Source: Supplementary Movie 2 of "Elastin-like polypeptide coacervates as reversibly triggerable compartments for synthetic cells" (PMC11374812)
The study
The authors use water-in-oil-in-water double emulsion droplets as cell-sized containers for elastin-like polypeptides (ELPs), synthetic polypeptides that can phase separate. They make the droplets on a microfluidic chip and then test how the polypeptide inside responds to changes in pH, temperature and osmolarity. No living cells are filmed.

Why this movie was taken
It belongs to the description of droplet production, before any trigger is applied. It is the fluorescence counterpart of a bright-field movie; the text cites both for the second junction of the chip, where the inner solution surrounded by fluorinated oil with surfactant meets the outer aqueous buffer (100 mM NaCl, 50 mM phosphate, pH 7.4, with tween-20). The inner solution holds 25 µM of the ELP PRE-h-46, of which 4 mol% carries the dye cy3. Single panel, one channel: magenta shows cy3-labelled ELP; oil and outer buffer are not labelled. The printed clock runs from 0.0 to 939.3 ms over 102 frames, about 9.3 ms apart. Scale bar 100 µm.

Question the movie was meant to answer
Where is the labelled polypeptide while droplets are being produced on the chip?

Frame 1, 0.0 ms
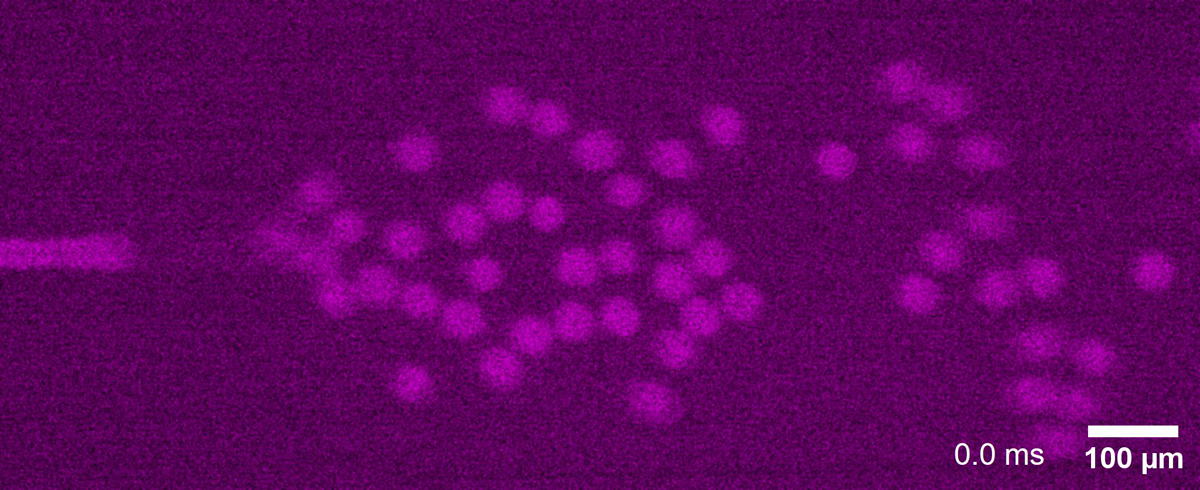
The system is a synthetic cell in the making: a water droplet carrying an elastin-like polypeptide (ELP), wrapped in a fluorinated oil shell and suspended in aqueous buffer. In general, ELPs stay dissolved while their chains are well hydrated, and separate into polypeptide-rich condensates when warming, salt or loss of charge favours chain-chain contacts. At this junction the outer buffer shears the oil-sheathed inner stream until it breaks up, with surfactant in the oil and tween-20 in the buffer stabilising the two interfaces. No trigger is applied yet; the movie asks whether the polypeptide stays in the inner compartment through this step.

The cy3-labelled ELP now fills a continuous thread upstream, which ends at the junction, and beyond a gap it sits in dozens of separate, roughly 40–50 µm droplets spreading into the wider channel. The close-up shows each droplet filled throughout, without bright puncta or a distinct rim, so the ELP is probably still dissolved, although noise and motion blur could hide small condensates or a thin interfacial layer. Between droplets the signal drops to less than a tenth of the droplet signal above the level beside the inlet channel, with no visible trails of escaped ELP; that faint excess is probably glare from the droplets. The oil shells are unlabelled, so their presence here is inferred from the chip design.

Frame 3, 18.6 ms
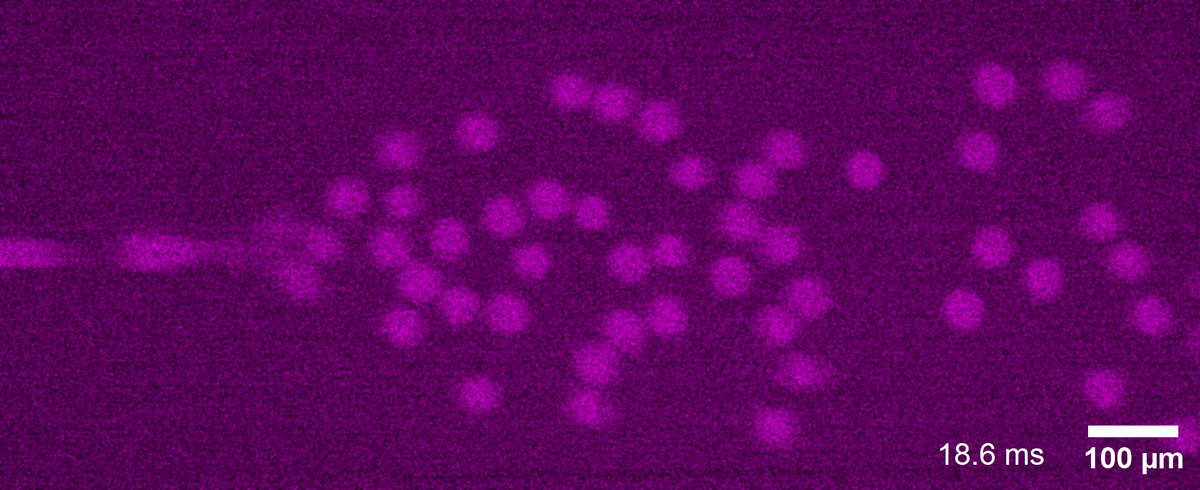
The inner stream turns out to be a train of ELP plugs, and the tail of one is now feeding the junction while the next follows. A gap of about 45 µm separates the two. The leading plug's tail advances about 95 µm in 9 ms (roughly 10 mm/s), so the gap travelled in from upstream and is not a pinch-off at this junction. The companion bright-field movie shows such gaps as oil bridges between aqueous plugs, probably set at the first junction, where two-step chips generally divide the inner phase [PMC13623284]. The faint signal ahead of the plug is more likely ELP drawn fast through the orifice, plus droplets smeared in transit, than leaked ELP, because it stays on the flow axis and leads to about three new, blurred droplets.

Beyond the junction the droplets fan out. Those just released travel at roughly 5 mm/s, while some farther along move at under 2 mm/s, as expected when flow enters a wider channel. Close neighbours that can be followed stay separate, consistent with surfactant-stabilised shells. Their ELP signal neither clusters nor fades visibly, so the polypeptide remains encapsulated and probably dissolved.

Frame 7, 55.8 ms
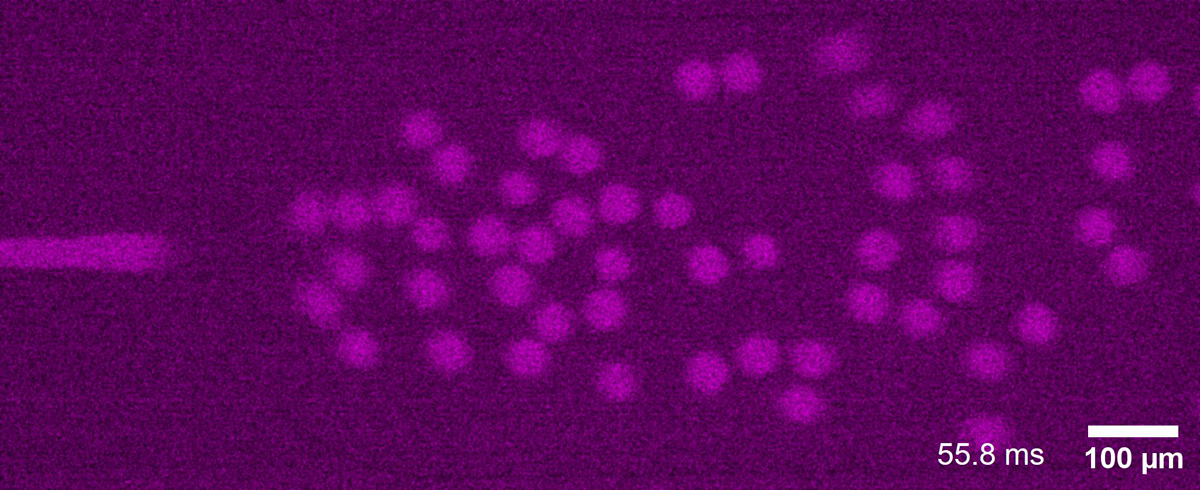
The junction empties one ELP plug after another into separate compartments. One whole plug passes and the blunt tip of a third arrives, separated each time by a gap that moves in from upstream, so the thread's apparent break and recovery are oil bridges going by. As the middle plug's tail enters, its leading signal bends off axis, as the ELP finger does in the companion bright-field movie before droplets pinch from it. About seven new droplets appear in 37 ms, one every 5 ms or so, so individual pinch-offs are undersampled. The bent streak gives way to discrete droplets, which favours a stretched finger or smeared transit over leaked ELP.

Downstream, a central pair drifts at about 2.5 mm/s and moves apart, while droplets on the flanks reach 5–6 mm/s and one passes its neighbours. The earlier explanation by channel widening is therefore incomplete: buffer probably flows faster around the crowded centre, or droplets ride at different depths. None of the droplets followed fuses, consistent with surfactant-stabilised interfaces. Some keep slightly different diameters (roughly 37 versus 42 µm), suggesting uneven pinch-off, yet their ELP signal remains diffuse and confined.

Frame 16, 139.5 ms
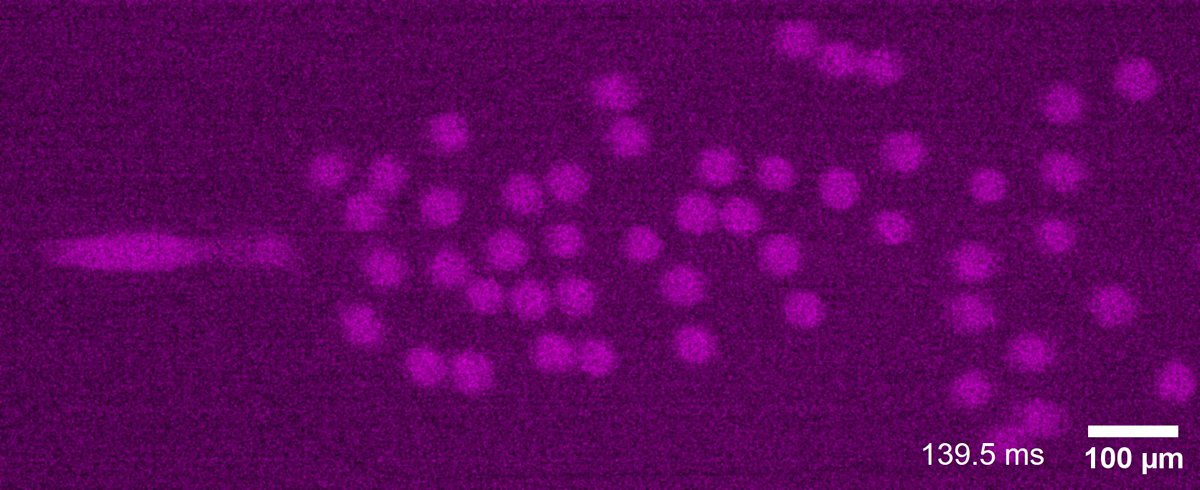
The junction works through about three more ELP plugs in 84 ms, one every 26 ms or so, and divides each into roughly five droplets, about sixteen in all. The oil bridges between plugs advance about 95 µm from each frame to the next, so this plug cycle is resolved, although single pinch-offs every 5 ms are not. The roughly 190 µm segment now at the junction is the tail of the latest plug, followed by a bridge. Twice, faint smears past the junction become discrete, ELP-filled droplets by the next frame, further evidence against leakage.

Downstream, a touching pair advances together at about 2.8 mm/s without fusing, and a small droplet nearby stays small, so the surfactant-stabilised interfaces appear to hold. A droplet deflected toward the flank speeds up to about 5 mm/s and overtakes its companions, supporting faster flow around the crowded centre. The ELP stays diffuse inside the droplets.

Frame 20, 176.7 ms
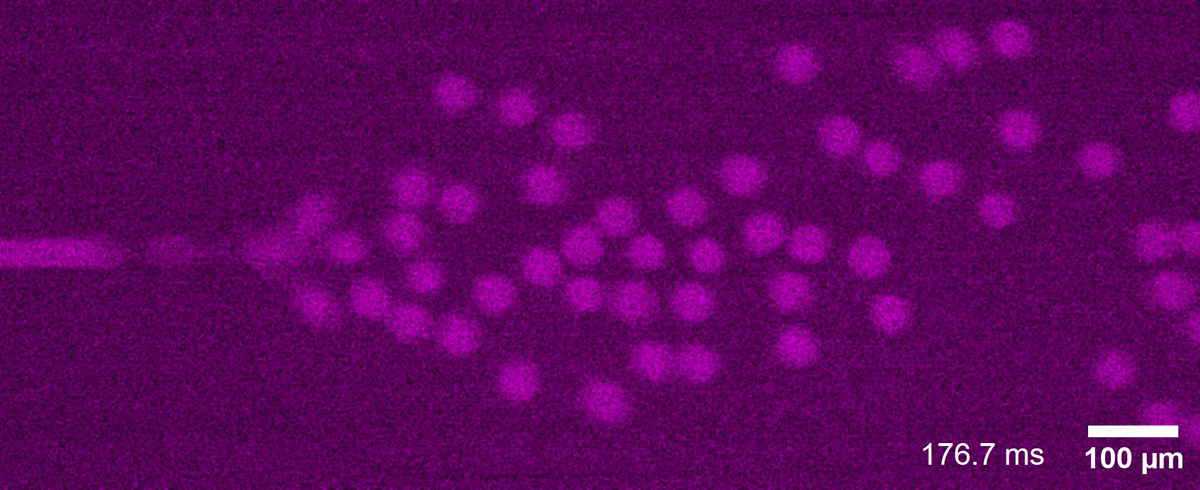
The junction adds about eight ELP droplets in 37 ms, one every 5 ms on average. They reach the channel unevenly, with no new discrete droplet in one 9 ms step and at least three in the next. The plug train probably explains this: each oil bridge interrupts the ELP supply, so droplets come in bursts of about five with a lull between. Newcomers slow behind the crowd and are deflected to either side of the axis, which probably helps build the fan.

Two adjacent droplets show the velocity gradient directly: the outer one advances at about 5.5 mm/s and the inner at about 3.6 mm/s, so they separate, while the crowded centre drifts at about 2.3 mm/s. A chain of three near the flank swings until its trailing member lies closest to the centre, as a loose cluster might in uneven flow. Its members stay distinct, and touching droplets in the centre do not fuse, so these contacts still cause no visible mixing of contents. The ELP remains diffuse and confined to the droplets.

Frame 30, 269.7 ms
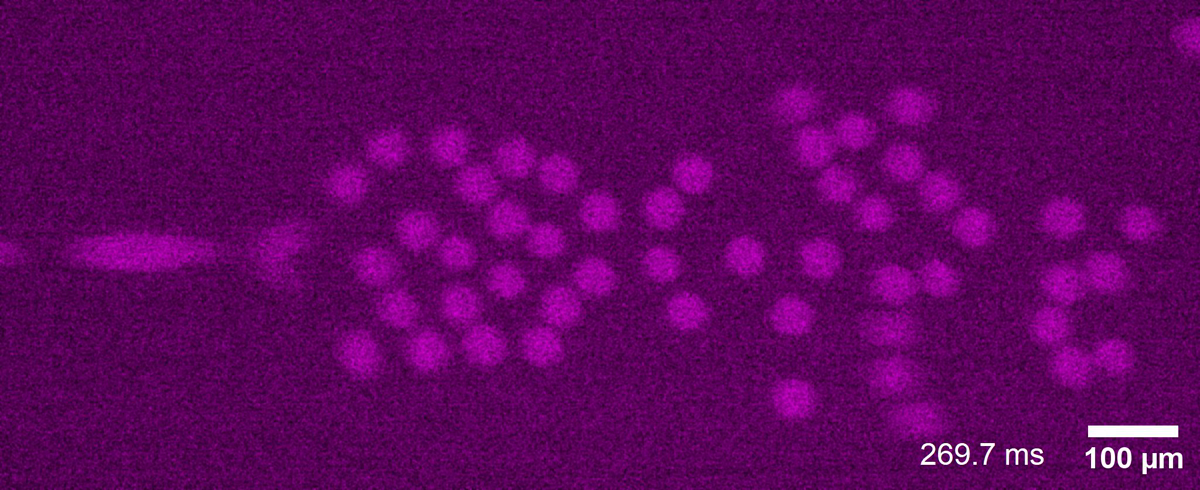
The junction packages ELP into about eighteen more droplets in 93 ms, still roughly one every 5 ms, while those already released gather into loose rafts. Some twenty droplets now form a compact group just beyond the junction, separated from an earlier group by a sparse zone. The centre still drifts at about 2.9 mm/s, so newcomers catch up and are pushed aside. A forked smear behind the raft probably records two droplets deflected in opposite directions within one exposure.

Flank speeds are less uniform than my 5–6 mm/s suggested: one droplet briefly reached about 15 mm/s, and a neighbouring pair surged to 7–9 mm/s, then slowed to about 4 mm/s. Buffer is probably diverted into fast lanes around the crowd. The surging droplets looked stretched and dim, but the pair became round and bright again on slowing, so motion blur explains the dimming better than ELP loss. A small central droplet stays small throughout, and I see no fusion or ELP puncta.

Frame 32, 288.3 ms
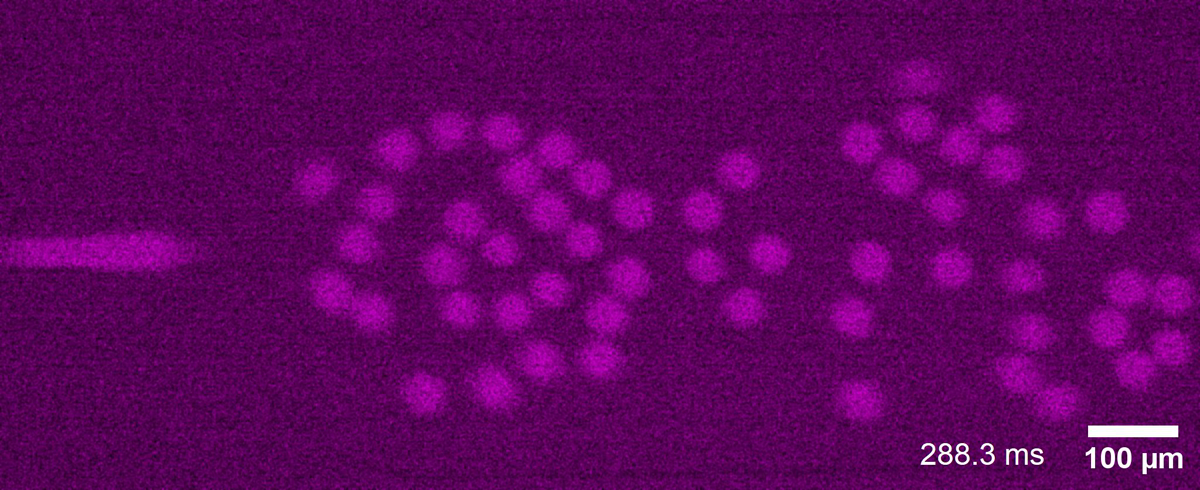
The junction delivers about four ELP droplets in 19 ms, roughly one every 5 ms, as one ELP plug ends, an oil bridge passes and the next plug reaches the junction. The forked smear briefly became a continuous branching one with a single distinct droplet beside it, then resolved into separate, filled droplets and left the gap behind them at background level. This supports smeared transit rather than an ELP leak.

The raft is not drifting as a unit: its rearmost central droplets advance at about 4 mm/s but its leading ones at only about 2 mm/s, so it compresses along the flow. Its edge droplets move outward at 4–4.5 mm/s, probably because buffer and newcomers press from behind and escape around the slower centre. Farther along, an outermost droplet moves at about 7 mm/s past neighbours at about 3 mm/s, supporting fast side lanes. Another flank group slows and regains round, bright outlines. No fusion or ELP puncta are visible, so the polypeptide remains confined and probably dissolved.

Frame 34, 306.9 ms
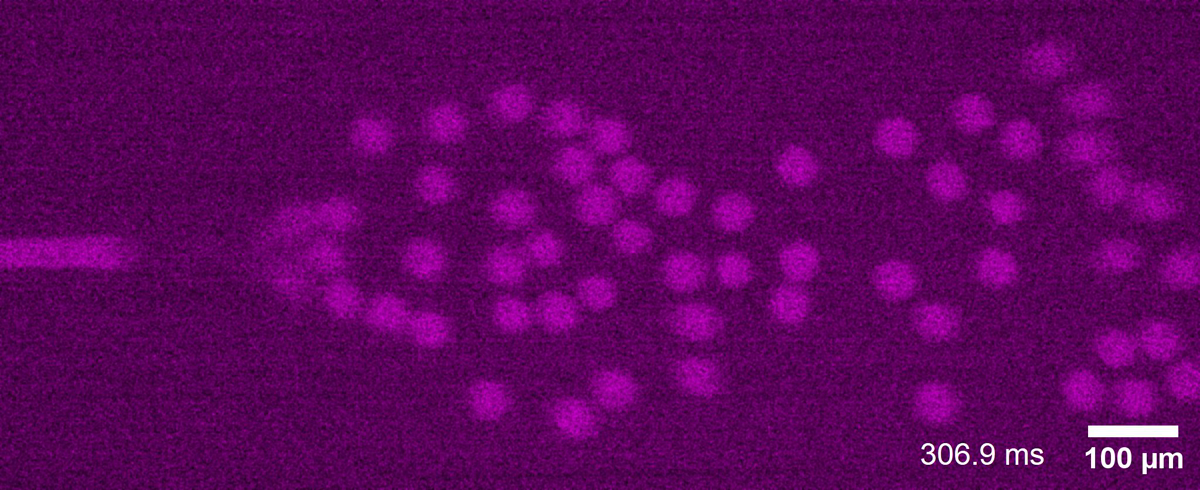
The junction keeps portioning ELP into compartments, and the raft ahead behaves like a traffic jam. The last 125 µm or so of one ELP plug feeds the junction, and the tip of the next, about 60 µm behind it, then advances roughly 105 µm to take its place. One new droplet slips to the flank and trails an existing pair as a chain of three. Two more emerge from a broad smear, which is probably several droplets swerving as they meet the slower raft.

Compression continues only along the raft's centre. A rear droplet at about 3.6 mm/s catches the small droplet ahead, which moves at about 2.7 mm/s, while the leaders drift at 1.7–1.8 mm/s. Along one edge, two droplets slide past at 5–6 mm/s, so the raft is also being sheared. Farther along, two members of a flank cluster accelerate from about 4 to 6–7 mm/s and pull away, evidence that these groups are held only loosely, if at all. Newly touching pairs remain distinct, and the ELP stays diffuse, without visible puncta.

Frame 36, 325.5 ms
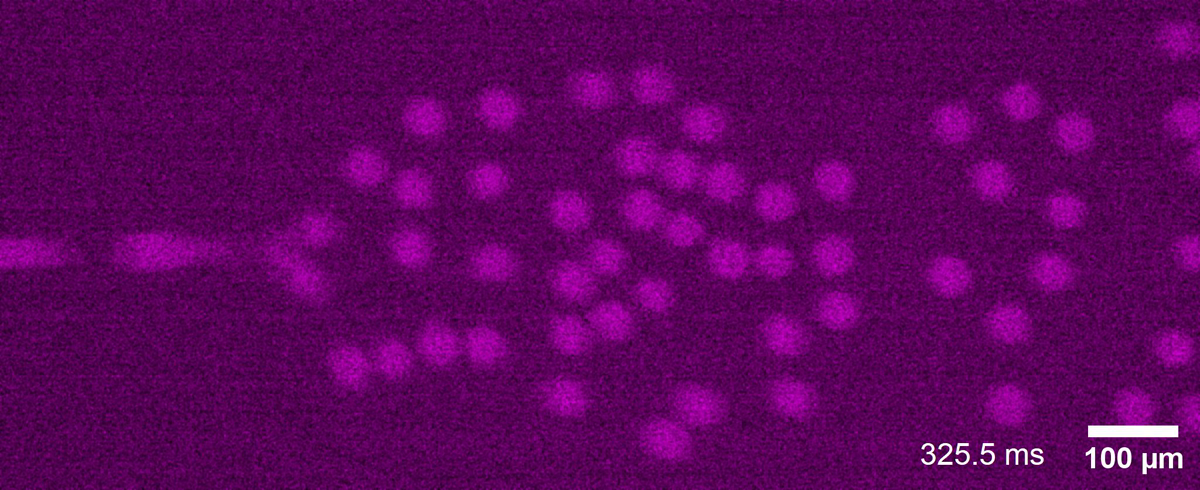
The junction packages about four more ELP droplets in 19 ms, one every 5 ms or so. The broad smear resolves into separate, filled droplets diverging to both sides, leaving background-level gaps, which again favours smeared transit over leaked ELP. One newcomer extends the flank chain from three to four. Its rear members move outward faster than its front ones, so the tail swings from nearest the axis to farthest from it, probably carried by buffer diverted around the raft.

The raft's centre continues to shorten, by roughly 10%, as its rear droplets advance at about 4 mm/s and its leaders at 2–3 mm/s. Droplets on both flanks now pass at 5–6 mm/s, so the shear I described along one edge acts on both sides. A close leading pair separates cleanly, its centres moving from about 50 to 63 µm apart, as expected for weak contacts between stabilised interfaces. Small droplets remain distinct and the ELP diffuse, with no visible fusion or puncta.

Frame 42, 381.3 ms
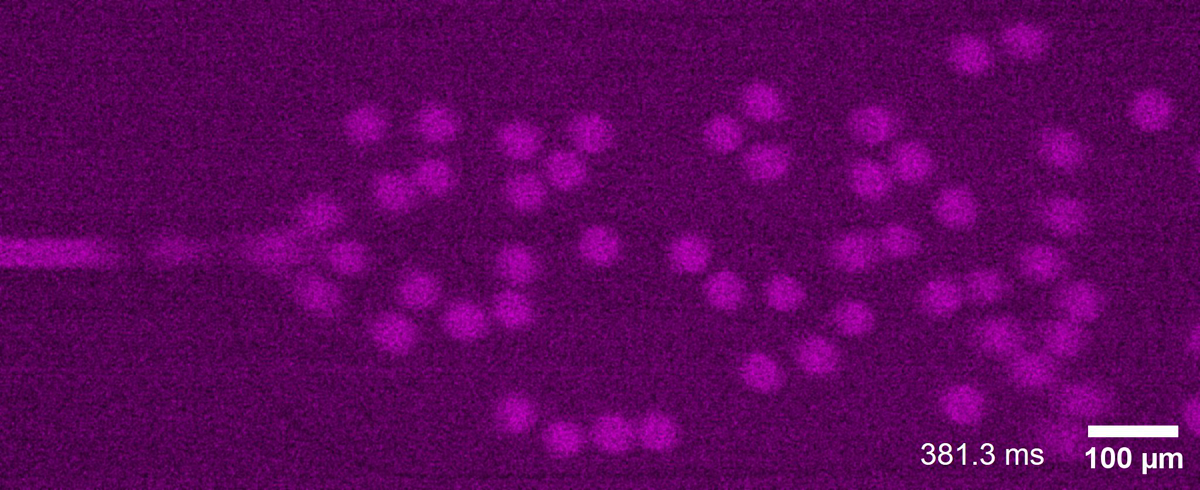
The raft of ELP droplets stops compressing and pulls apart, so the jam I described was transient. Its centre shortens slightly until about 344 ms, then lengthens by roughly 30% (about 270 to 350 µm). Its leaders accelerate from about 2 to 6–7 mm/s while its rear droplets slow from 4 to 2 mm/s. The slow zone has thus moved to the raft's rear, probably because buffer from the side lanes turns inward around its front. One dim flank droplet reaches about 11 mm/s, passes alongside the raft and joins the leaders, supporting that route.

The junction adds roughly eleven droplets, again about one every 5 ms. The flank chain of four advances at 3–4 mm/s and bends without scattering, whereas one touching central pair separates from about 47 to 66 µm, so contacts last only as long as local flow permits. Small droplets stay small, and the ELP remains diffuse and confined, without visible fusion.

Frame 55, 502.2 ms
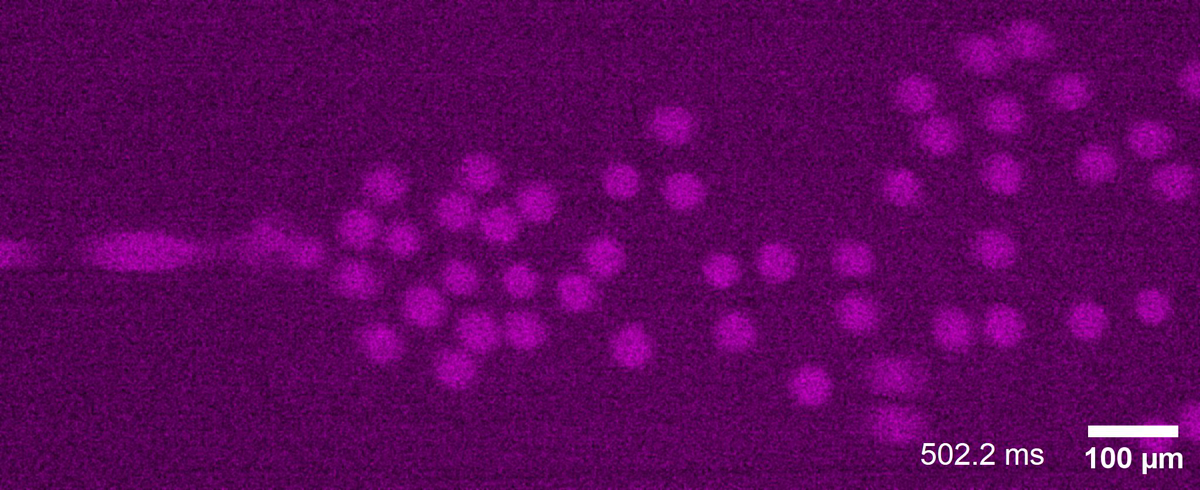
The queue of ELP droplets rebuilds itself, so the jam I called transient is better described as recurrent. While its leaders pull away, about twenty new droplets arrive (still one every 5–6 ms), and a compact group of similar number fills the space just beyond the junction again. Two central neighbours about 48 µm apart mark the split. The front one advances at 3–4 mm/s and leaves, while the rear one slows from about 2.8 to 2.0 mm/s, widening the gap to some 130 µm as newcomers collect behind it. Slow droplets probably seed each jam by diverting buffer to the sides.

A tight flank cluster of four shows how little holds the droplets together. In 37 ms it spreads to nearly 300 µm, its innermost member moving at 2 mm/s and its outermost at roughly 8–10 mm/s. The blurred outer droplets are probably dimmed by motion. Touching droplets separate intact, small ones stay small, and the ELP remains diffuse and confined, without visible puncta or trails in the gaps.

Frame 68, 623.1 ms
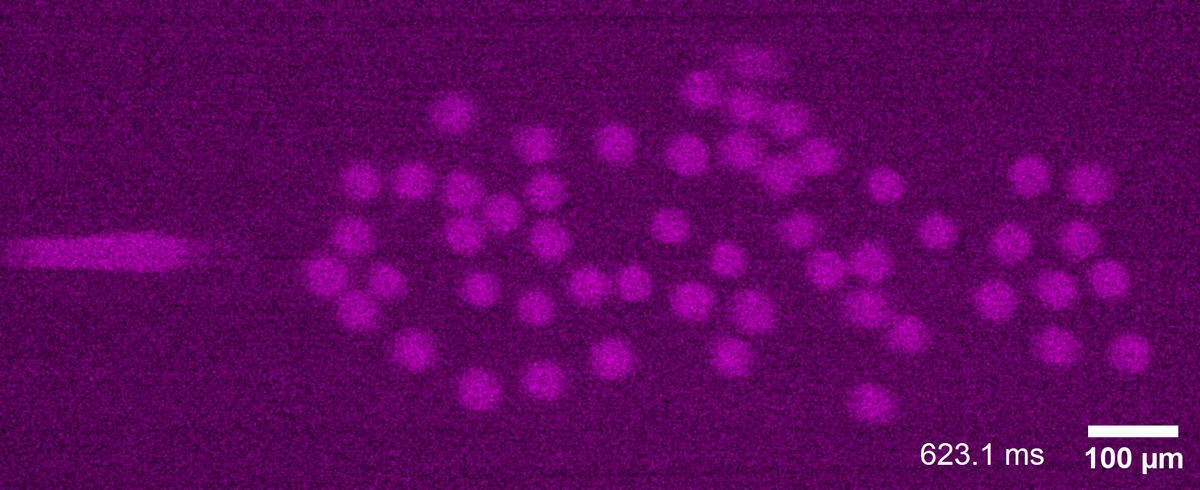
The jams of ELP droplets now merge into one elongated crowd as the junction supplies roughly 25 more, still about one every 5 ms. I wrote that the front droplet of the splitting central pair was leaving, but it slows to about 2 mm/s. The one behind gains on it, so their gap shrinks from 130 to about 60 µm before reopening slightly to 80.

Flank droplets also overtake the slow leaders, curve inward and join them. Farther ahead, one moves about 70 µm toward the axis while slowing from 4.4 to 2 mm/s, supporting buffer lanes that close in front of each crowd. A flank cluster of about eight speeds up from roughly 2.5 to 4.5 mm/s while largely keeping its arrangement, so neighbours can move together without adhering, if they share a flow lane.

Even in this dense packing, droplets stay separate, small ones stay small, and the ELP remains diffuse, without visible puncta or leakage.

